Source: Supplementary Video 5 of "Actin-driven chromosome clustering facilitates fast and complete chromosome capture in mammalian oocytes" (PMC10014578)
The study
The authors film live porcine oocytes, and examine human oocytes, to ask how chromosomes behave between nuclear envelope breakdown (NEBD) and spindle assembly, and what the cytoskeleton does in this period.

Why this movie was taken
It is part of the basic description of F-actin in the nuclear region, in oocytes with no inhibitor reported. Two parts follow one another, each a different oocyte. Part I: F-actin (EGFP-UtrCH) in grey and chromosomes (H2B-mCherry) in magenta; clock in hours:minutes, 00:00 is NEBD; the authors added white arrowheads. Part II: F-actin only, in grey, imaged at higher time resolution; clock in minutes:seconds, its zero not stated in the caption. The caption gives the Part II probe as mScarlet-UtrCH, but the label in the frame says EGFP-UtrCH; EGFP-Lamin B1 was also expressed but is not shown. The actin cortex is saturated in this type of recording. Scale bars 10 µm.

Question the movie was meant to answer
Is there F-actin in the nuclear region after NEBD, what form does it take, how does it change over time, and how is it placed relative to the chromosomes?

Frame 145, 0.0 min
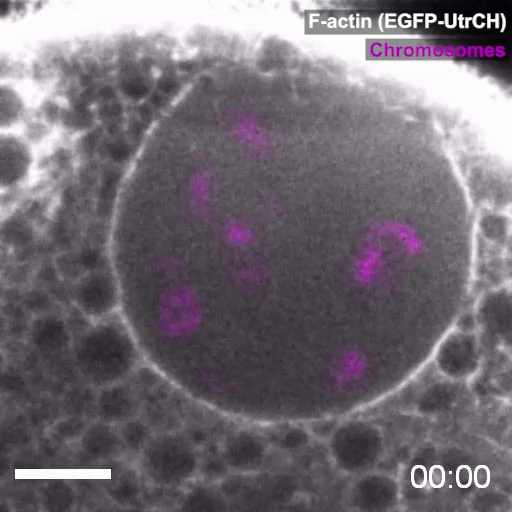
This is a fully grown pig oocyte resuming meiosis I, with its 19 pairs of homologous chromosomes (bivalents) spread through a very large nucleus. In mammalian oocytes the spindle forms without centriole-containing centrosomes and relatively slowly, so after NEBD the scattered chromosomes must be kept together and gathered before microtubules can align them. In starfish oocytes, whose nucleus is also huge, F-actin assembles in the nuclear region and carries distant chromosomes inward; the question here is whether a mammalian oocyte builds comparable actin, in what form, and where relative to its chromosomes.

At NEBD, the nuclear region is still round, about 37 µm across and close to the cortex. UtrCH marks a thin, nearly continuous F-actin rim at the nuclear boundary, joined in places to the cytoplasmic actin meshwork that runs between dark round bodies, probably lipid droplets. Inside, the probe is diffuse, with no resolvable filaments; this is probably unbound UtrCH, with glare from the saturated cortex adding to it on that side. The condensed chromosomes lie well apart, several micrometres from one another, and some are near the rim. The envelope has therefore not visibly collapsed, and neither actin nor chromosomes have yet reorganised in this plane.

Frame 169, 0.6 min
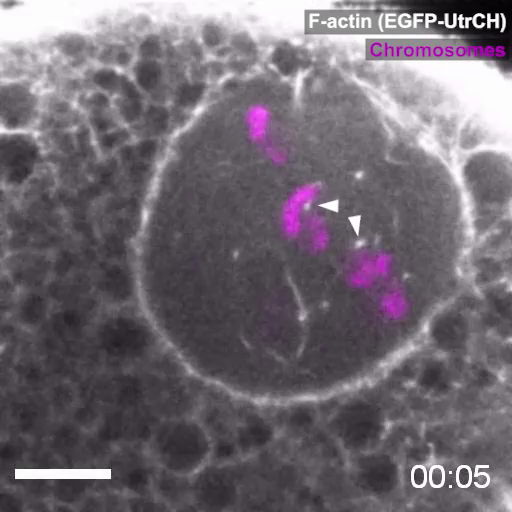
Within five minutes of NEBD, the oocyte has assembled F-actin inside the nuclear region, where none was resolvable before. UtrCH now marks two forms: thin, curved filaments or bundles, one running about 10 µm through chromosome-free space, and small bright puncta. Two puncta, marked by the authors' arrowheads, lie against or very near bivalents, while others have no chromosome beside them in this plane. The puncta could be chromatin-associated actin patches, as in starfish oocytes, or bundles cut in cross-section.

Loss of the nuclear barrier probably admits cytoplasmic actin and nucleators, allowing polymerisation here. The boundary's F-actin has thickened, with strands projecting inward on the cortical side, and the region has narrowed to about 34 µm and become less regular. Contraction is possible, but so are loss of envelope tension or a shifted plane.

The visible bivalents form a loose central row, but they cannot be matched to the earlier ones, so inward transport is not yet shown.

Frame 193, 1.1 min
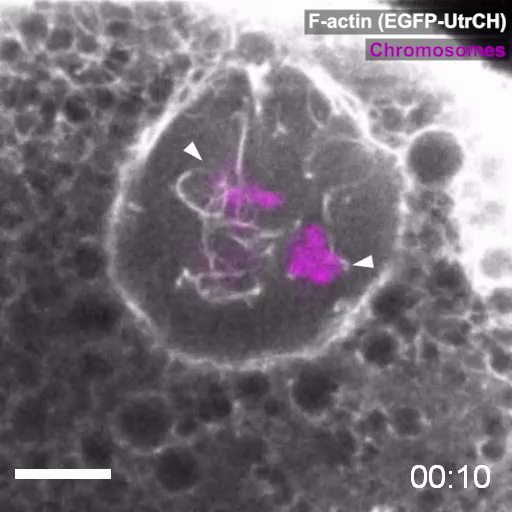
Between 5 and 10 minutes after NEBD, the oocyte extends its sparse nuclear F-actin into long bundles, now concentrated around chromosomes. UtrCH shows loops and crossing strands over and between the faint, partly out-of-focus bivalents on one side, and one fairly straight bundle of about 8 µm reaches these chromosomes from near an actin-rich inward fold of the boundary. Such bundles could couple chromosomes to each other or to the boundary. The straight one may carry tension, whereas the loops look slack or bent, so contact alone does not show pulling.

Several bivalents now form a compact cluster about 6 µm wide, with a small actin patch at its edge. This suggests gathering, although chromosomes entering or leaving the plane could contribute.

The boundary's F-actin is thicker and more angular on the cortical side, and the region has narrowed again, to about 30 µm. The continuing trend favours real shrinkage over a plane shift, but not whether actomyosin contraction or envelope collapse drives it.

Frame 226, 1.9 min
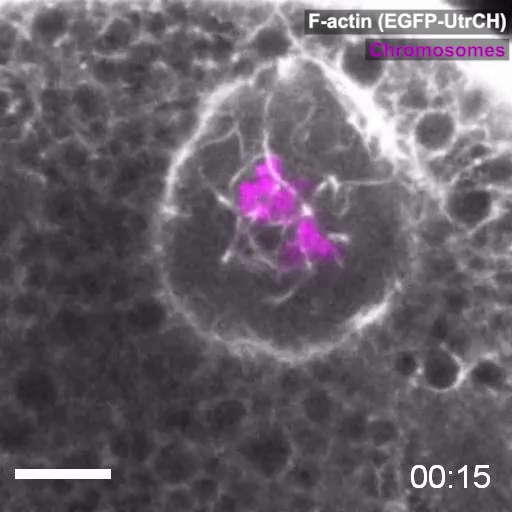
Fifteen minutes after NEBD, the oocyte has its visible bivalents gathered into two nearly touching groups, with F-actin bundles enclosing and linking them. At 10 minutes the visible bivalents lay in several groups spread over about 17 µm; now they span about 14 µm near the middle of the region, and a bright actin spot sits at the junction of the two groups. One bundle runs more than 10 µm from the actin-rich peak of the boundary, over the larger group, to this junction. A thin, taut-looking strand joins the cortical-side boundary to a curled bundle beside the chromosomes. This arrangement would suit bundles that draw bivalents together or push them inward, but no single bundle can be followed while it moves a chromosome.

The region has narrowed to about 26 µm, while its long axis remains near 31 µm, so any shrinkage is uneven. The surrounding droplets no longer match, so a plane shift may contribute to both the narrowing and the apparent gathering. F-actin still outlines most of the boundary, thickest toward the cortex.

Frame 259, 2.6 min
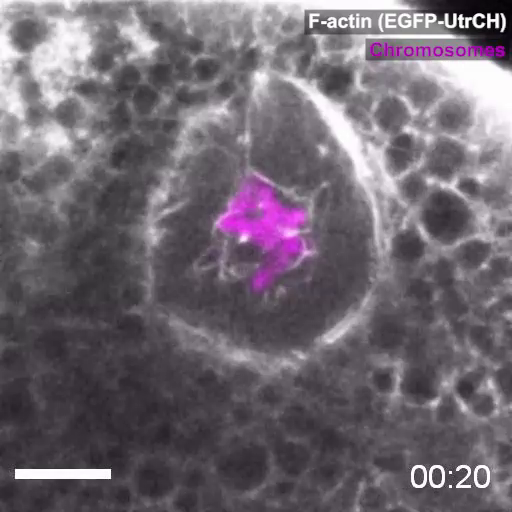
Twenty minutes after NEBD, the oocyte's two chromosome groups have merged into one continuous mass, and its F-actin has condensed around them. The mass still spans about 13 µm, so this step joined the groups more than it shortened the whole array. UtrCH now marks short bundles along its edges and bright spots within or against it, while most curled bundles and the thin strand to the cortical-side boundary have gone from this plane. They may have shortened, disassembled or left focus.

One long link remains, probably the bundle seen earlier: it runs straight for about 9 µm from the boundary's peak to the mass, then bends sharply along the chromosomes. That shape suits a tether under tension, but the bundle's pull remains unproven. A dark, rounded space persists beside the chromosomes, framed by actin; a nucleolar remnant is one guess.

The region has narrowed further, to about 23 µm, with its long axis near 30 µm, and its cortical-side F-actin forms a smoother band.

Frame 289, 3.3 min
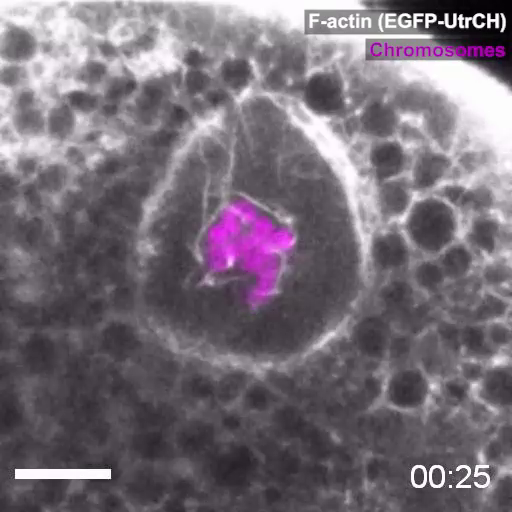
Twenty-five minutes after NEBD, the oocyte holds its chromosomes as one mass and gathering has slowed. The visible mass still spans about 12 by 9 µm, though a gap inside it has filled, so the bivalents are probably packing locally rather than travelling far.

F-actin now lies mainly around the mass. UtrCH shows a straight bundle along one edge and another that follows the opposite edge and continues outward toward the boundary. Most of the curled bundles below the mass are gone from this plane. At least two long, thin bundles now connect the boundary's peak region to the chromosomes. The mass remains about 10 to 11 µm from that peak, so these links are not visibly reeling it in; they might instead hold or steady it, or be bundles newly in focus.

The region's width is nearly steady at 23 µm, and its long axis is about 28 µm, so shrinkage has slowed too. The dark space is now an open notch, which weakens the nucleolar guess.

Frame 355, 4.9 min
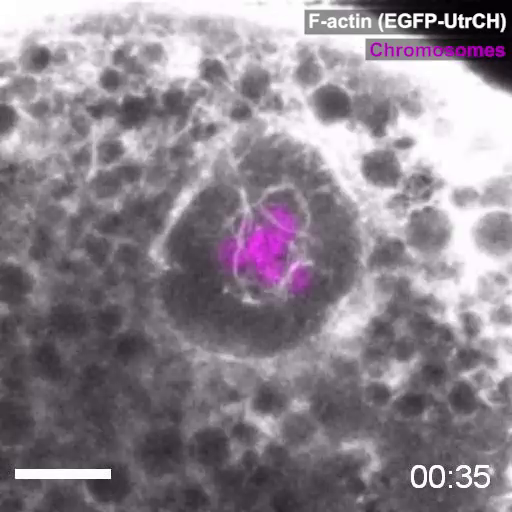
By 30 minutes after NEBD, the oocyte had packed its chromosomes into a rounded mass about 9 µm across, closing the earlier notch, so the slowing at 25 minutes was not the end of compaction. F-actin bundles curved around this mass, while others fanned inward from the boundary's peak, some ending short of the chromosomes.

At 35 minutes, UtrCH shows loops around the mass and strands crossing over it, like a loose cage; one strand still leads toward the boundary near the peak. Such an enclosing network could hold bivalents together until microtubules take over, with contraction or shortening of its bundles tightening it, but neither is shown directly. The mass has not shrunk further, and one bivalent now looks nearly separate.

The fan is gone and the region measures only about 20 by 23 µm, with a patchier boundary. Unmatched droplets and stronger cortical glare indicate a plane shift, so neither actin disassembly nor renewed shrinkage is certain.

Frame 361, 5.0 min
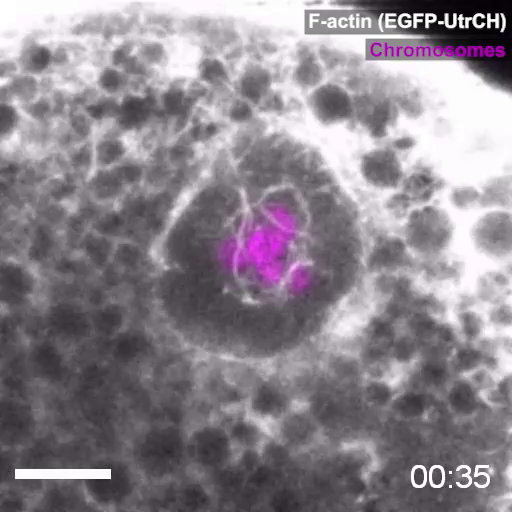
The oocyte has not moved on: this is the same 35-minute time point, so the unchanged actin and chromosomes do not show that the network is stable.

The arrangement does refine the cage idea. One UtrCH-marked loop arches about 2 µm clear of the chromosome mass, leaving a chromosome-free space beneath it, so at that spot, in this plane, F-actin is not pressing directly on chromatin. The nearly separate bivalent has a bright, curved bundle along the side facing the mass rather than around its outside. That bundle could link this bivalent to its neighbours, but it is not placed to push it inward from behind. The network therefore looks more like a mix of close contacts and slack loops than a uniformly tight shell, although bundles above and below the plane are unseen.

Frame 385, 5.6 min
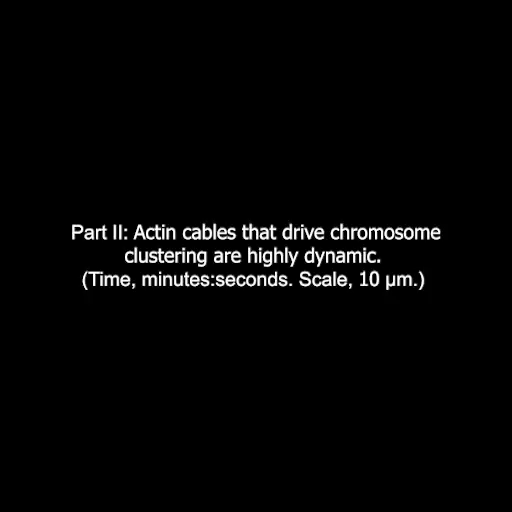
No oocyte is visible here: the movie moves to its second part, a different oocyte, so nothing that follows continues the 35-minute state. The title's claim that actin cables "drive" clustering is the authors' conclusion. Part I showed bivalents gathering while F-actin bundles formed around and between them, but no single bundle could be followed as it moved a chromosome.

The first oocyte's bundles also changed so much between five-minute samples that turnover, sliding, shortening and drift out of focus could not be told apart. Actin filaments in cells can assemble and disassemble within seconds to minutes, so sampling on a seconds scale should show whether individual cables grow, bend, shorten or vanish. A dynamic network could repeatedly catch and release chromosomes, whereas a stable one would act more like fixed scaffolding. Because Part II shows only F-actin, it can test cable dynamics but not directly whether cables pull chromosomes.

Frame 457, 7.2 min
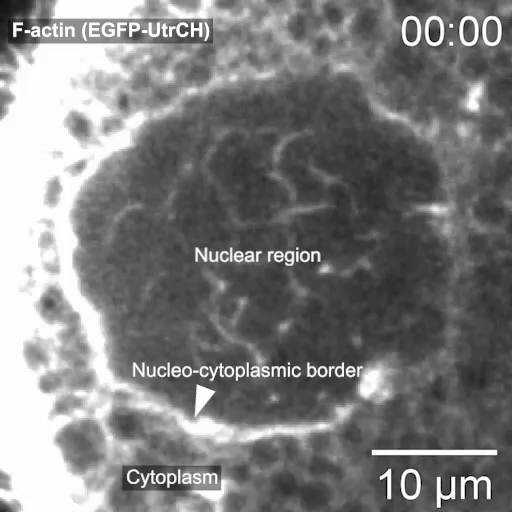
This second oocyte has already built F-actin in its nuclear region, so the actin seen in Part I is not peculiar to one cell. Part I showed no internal filaments at NEBD, so this oocyte is probably some minutes past it; 00:00 here need not mean NEBD.

UtrCH marks separate curved bundles roughly 4 to 7 µm long, plus puncta, scattered through a region about 30 µm across. Most wind and seem to end freely, as expected for slack cables or ones leaving the plane, and few visibly reach the border. One short, straight spike projects about 3 µm inward from the border opposite the cortex, perhaps a cable anchored or nucleated there.

The border's F-actin is thick toward the cortex and faint on the far side, with one bright patch. Droplets remain outside, so the region still excludes large organelles. Chromosomes are not shown, and one time point cannot reveal turnover.

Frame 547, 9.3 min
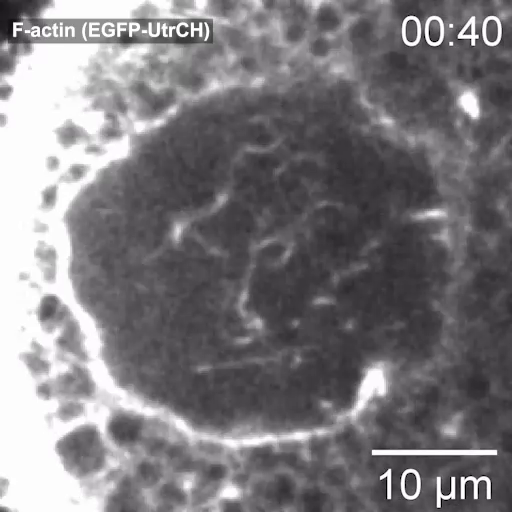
This oocyte remodels its nuclear F-actin within tens of seconds, far faster than Part I could sample. After 10 s some cables are still recognisable, including the curved one near the centre, with longer arcs now visible toward the cortex. By 40 s the outermost arc is no longer where it was. UtrCH shows it progressively deeper at 20 and 30 s, so it was probably drawn several micrometres inward and joined to winding cables, now over 10 µm long, rather than lost in place. A nearly straight cable close to the border, absent at 20 s, is roughly 6 µm long at 30 s and 9 µm at 40 s.

Nearby droplets and the roughly 3 µm border spike remain recognisable, so a large plane shift is unlikely, though thin cables could still drift or writhe through focus. Growth of the straight cable from one end would need about 0.3 to 0.6 µm/s, which would be fast, so joining or sliding of existing bundles, or tilting into the plane, fits at least as well. The cable may be under tension or simply stiff.

The border's F-actin persists, but its kink has flattened and its bright patch has become elongated. The region stays about 30 µm wide, so this turnover occurs without measurable shrinkage here.

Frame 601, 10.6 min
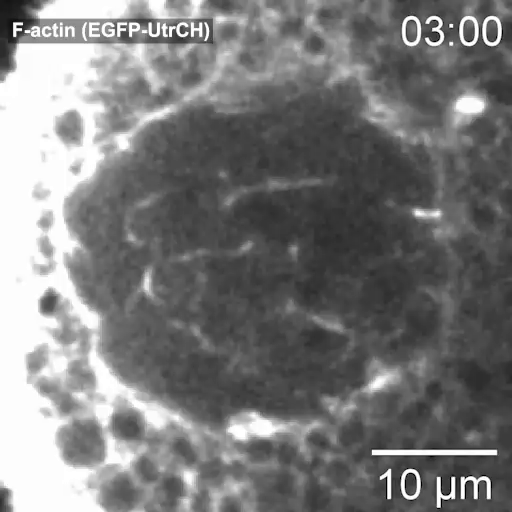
Over the next 140 s this oocyte keeps rebuilding its nuclear F-actin and carries it inward, so the network is dynamic rather than a fixed scaffold. Cables on the cortical side shift from near the border toward the middle at roughly 2 µm/min on average, while the border itself stays in place. Chromosomes attached to such cables would be carried centripetally, but none are shown.

Shape changes are just as fast. UtrCH shows cables joining or crossing into a closed loop about 7 µm long by 01:10, which opens by 01:30. At 02:10 a cable of roughly 15 µm runs inward from near the border, alongside an angular frame a few micrometres across. By 02:40 mostly shorter pieces and puncta remain, and at 03:00 separate cables up to about 9 µm long occupy new positions. Assembly with severing or disassembly probably contributes, along with sliding and movement through focus.

The border spike persists throughout, so turnover differs between structures and gross defocus is unlikely. A bright border patch forms by 01:10 and persists, perhaps as local actin assembly. The region stays about 30 by 28 µm; one side of its border only blurs at 03:00.

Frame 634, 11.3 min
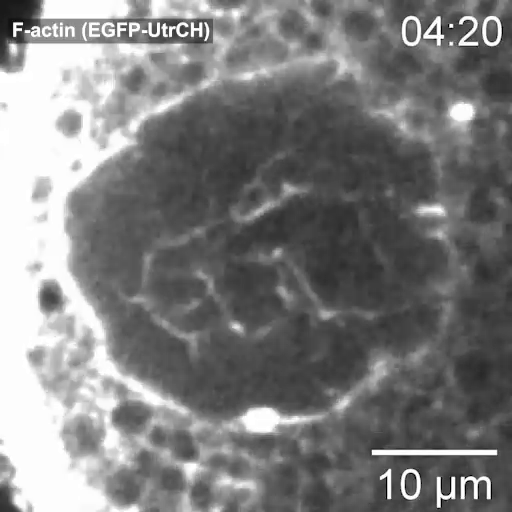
This oocyte links its nuclear F-actin into larger assemblies and then breaks or rearranges them, all within 80 s, while cables keep moving inward. By 03:10, separate cables have given way to a chain with a closed loop of about 3 µm. That loop has opened by 03:30, and by 03:50 the cables are in shorter curved pieces with small rings. A new cable lies close to the cortical-side border at 04:00; by 04:20 it has shifted about 2 µm deeper and become part of an almost unbroken chain of about 20 µm, next to a sharply kinked cable of about 10 µm. New cables are therefore added near the boundary and join older ones as they travel.

Angular bends and bright nodes suggest crosslinked or branched junctions, although cables simply crossing would look similar. Such linkage could transmit force between distant chromosomes, but repeated remodelling makes any single link short-lived.

The border spike persists, while the bright border patch condenses into a rounded body of about 3 µm, perhaps by local contraction or assembly. The region's outline is little changed, at about 30 by 27 µm.

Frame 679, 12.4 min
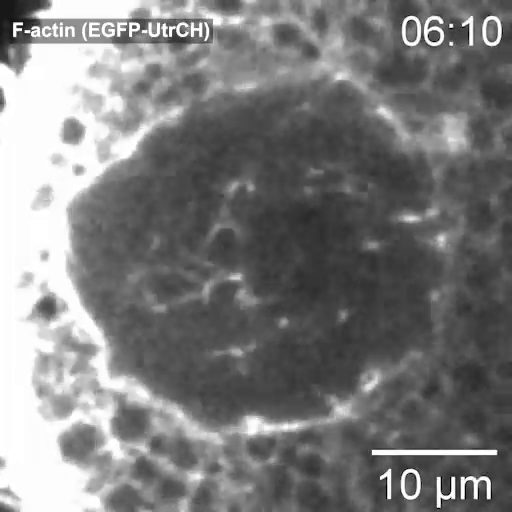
This oocyte draws its long actin chain inward and takes it apart, partly relinks the pieces, and is left with mostly short cables and one small branched cluster by 06:10. The chain keeps a continuous arc until about 05:00, when UtrCH also marks rounded loops of 4 to 5 µm beside it. Its branched cortical-side end moves about 4 to 5 µm inward over 40 s, roughly 0.1 µm/s, stepwise from one time point to the next, then dwindles to a bright punctum by 05:20. Sliding, myosin-driven shortening or contraction through disassembly would fit. In starfish oocytes, the nuclear actin network contracts by disassembly, with no evidence for myosin (PMC5788506).

By 05:50 strands meet again at T- and Y-shaped junctions, which suggests crosslinking or branching, so connectivity rises and falls repeatedly. Meanwhile a dim, nearly cable-free area of about 8 µm opens beneath the arc, and by 06:10 most cables lie on its cortical side. Gathered chromosomes, microtubules or cables leaving the plane could explain it; none of these is labelled.

The border body seen at 04:20 flattens and shrinks, and a bright cytoplasmic body fades too, so slight focal drift may accompany actin disassembly. The region is about 29 by 27 µm.

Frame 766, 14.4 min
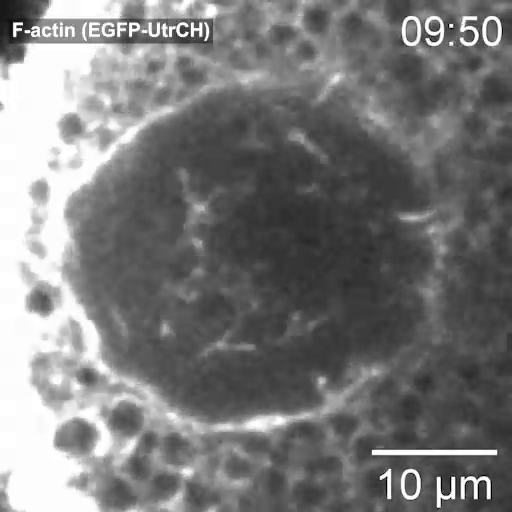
This oocyte again cycles its nuclear F-actin through linking and fragmentation, while cables that reach the boundary move away from it toward the interior. By 07:30 the pieces have become two well-separated kinked cables of about 8 µm. At 08:40, UtrCH marks a strand of roughly 7 µm running inward from near the cortical-side border to a junction with another cable, part of an arc that curves deep into the region. By 09:10 that layout is gone, replaced by a different spread of long strands; at 09:50 a shorter chain with a star-shaped node and separate bundles remain.

From 08:00 a strand also reaches in from the border corner away from the cortex. By 09:50 its main part lies about 3 µm deeper, so that site may nucleate or anchor cables that are then carried inward. On the cortical side the inward drift is about 2 µm/min, and cables gather along the edge of the dim zone, which few now cross. The border shows no clear dimple where cables attach, so tension is unproven.

The spike persists. The region's cross-section has fallen by about 7% since 00:00, to about 29 by 27 µm, a slow shrinkage beside the fast cable movement. Weaker links may simply be cables crossing the plane.

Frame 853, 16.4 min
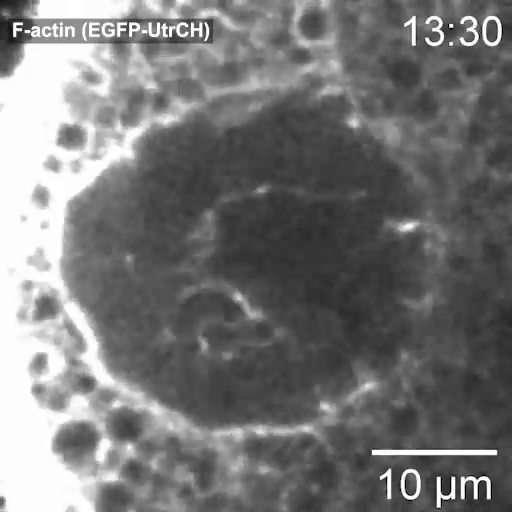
This oocyte moves linked F-actin from the boundary inward and arranges it as arcs and loops around a cable-free zone. By 10:30 the short chain has given way to mostly separate cables, one nearly straight. At 11:00 UtrCH marks a kinked cable of about 18 µm running from the cortical-side border into an angular frame. By 11:40 the border-linked stretch is gone and a branched assembly lies 2 to 3 µm further inward. The cable lies a little deeper at each 10 s step, so release followed by inward movement explains this better than loss and fresh assembly.

The strand that came from the border corner away from the cortex continues inward at about 1 µm/min. By 13:00 it forms part of a long arc, with loops beside it, around a dim zone of about 11 µm that almost no cable enters. Part I showed bundles curved around a chromosome mass, so this zone could hold chromosomes, but none are labelled here.

A small inward step appears in the border near the released cable and is still present at 13:30. This is the first hint of a border deformed at a cable contact, though uneven boundary collapse could also make it. The border spike becomes paired at 10:30 and single again by 12:50, so even this longer-lived structure remodels. The region is about 29 µm wide.

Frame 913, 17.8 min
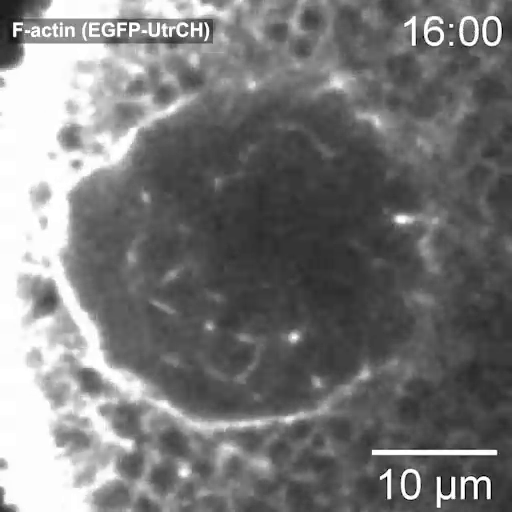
This oocyte closes its nuclear F-actin into a ring at the margin of the cable-free zone, opens it, and breaks the cables into short pieces. By 13:50 UtrCH outlines a ring of about 4 µm around a space darker than the surrounding nucleoplasm, still recognisable at 14:20 beside new scalloped arcs. The dark interior might be a chromosome or another body that excludes free probe; with chromosomes not shown, that is only a guess.

By 14:40 the ring has given way to short bundles and a long bent cable. By 15:10 short rods dominate, with a faint strand near the boundary persisting to 15:30, and rods, puncta and a shallow loop remain at 16:00. Severing or disassembly would fit. Droplets change only gradually from step to step, so slow focal drift contributes but no sudden plane jump explains the fragmentation. Less cable is now present in this plane than in the first minutes, and it still drifts inward at about 2 µm/min on the cortical side.

The boundary's inward step persists without a visible cable attached, which weakens the idea that sustained cable tension holds it in. The spike extends to about 4 µm by 14:20, then becomes a bright inner tip on a thin stalk. The region is just over 28 µm wide and its cross-section is about 11% below that at 00:00.

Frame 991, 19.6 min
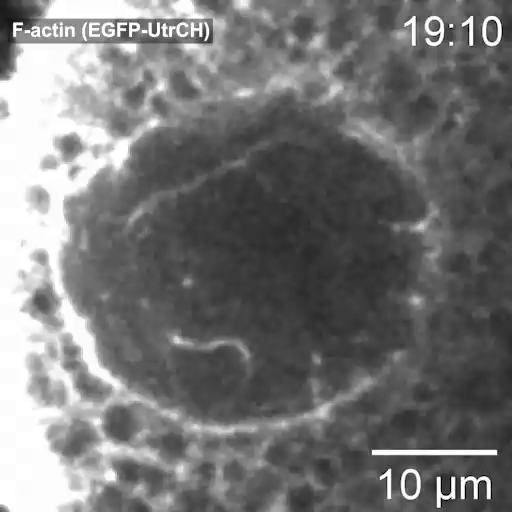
This oocyte moves from fragments to fewer, longer nuclear cables, now confined to the edge of a wide cable-free zone, so the rod-dominated state near 16:00 was not the end of assembly. Hooks and curved strands at 16:30 are only faint pieces by 17:00. By 17:40 UtrCH marks a nearly straight cable of about 12 µm with a short side branch, beside a row of rods and puncta. Thirty seconds later a bent strand and scattered pieces remain. By 18:40 a cable of about 15 µm spans the upper side of the zone, and it is still there at 19:10 with a slightly changed slope, while a separate cable of about 8 µm on the opposite side bends, straightens and becomes wavy.

Short pieces joining end to end, or fresh elongation, could build these cables. The steady inward drift seen earlier has stopped, and the zone they frame has widened to about 13 to 15 µm. Something growing in the centre could hold or push the cables outward, or the supply of new inward-moving cables may be failing; focal drift may add to this, since nearby droplets gradually change.

The border spike persists, now brightest at its base, and a second strand of 3 to 4 µm rises from the border away from the cortex, suggesting another anchoring or nucleation site. The region stays about 29 µm wide.

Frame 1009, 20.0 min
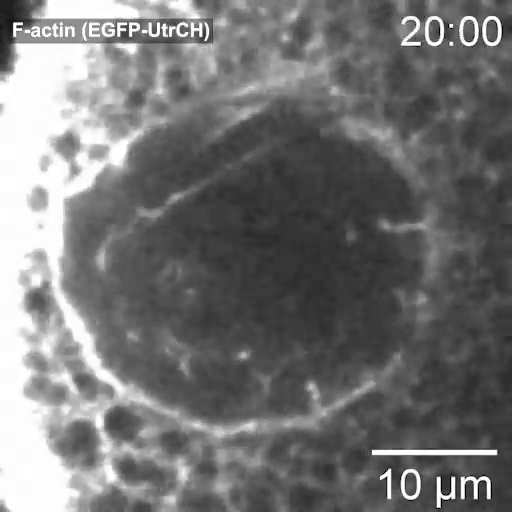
This oocyte dismantles one nuclear cable while keeping and lengthening another, so turnover is set cable by cable rather than across the whole network. The wavy 8 µm cable becomes, by 19:30, a straight link of about 4 to 5 µm between bright ends. Ten seconds later UtrCH marks only faint pieces and a punctum. Shortening followed by severing or disassembly would fit. Large droplets nearby still match, so gross defocus is unlikely, though the cable could have tilted out of the plane.

Meanwhile the long cable has now lasted at least 80 s in nearly the same place, whereas most earlier cables drifted inward and changed shape. Its cortical-side end bends and reaches outward, taking it from about 15 to 18 µm by 20:00, through elongation, joining or more of it entering focus. Most of it is now straight, perhaps under tension, but the kinked end looks slack. It runs along the edge of the cable-free zone, now about 15 µm wide, and a second, roughly parallel strand appears beside it near the border.

The border spike persists, while the strand anchored away from the cortex shortens to about 2 µm. The region's width stays near 29 µm.

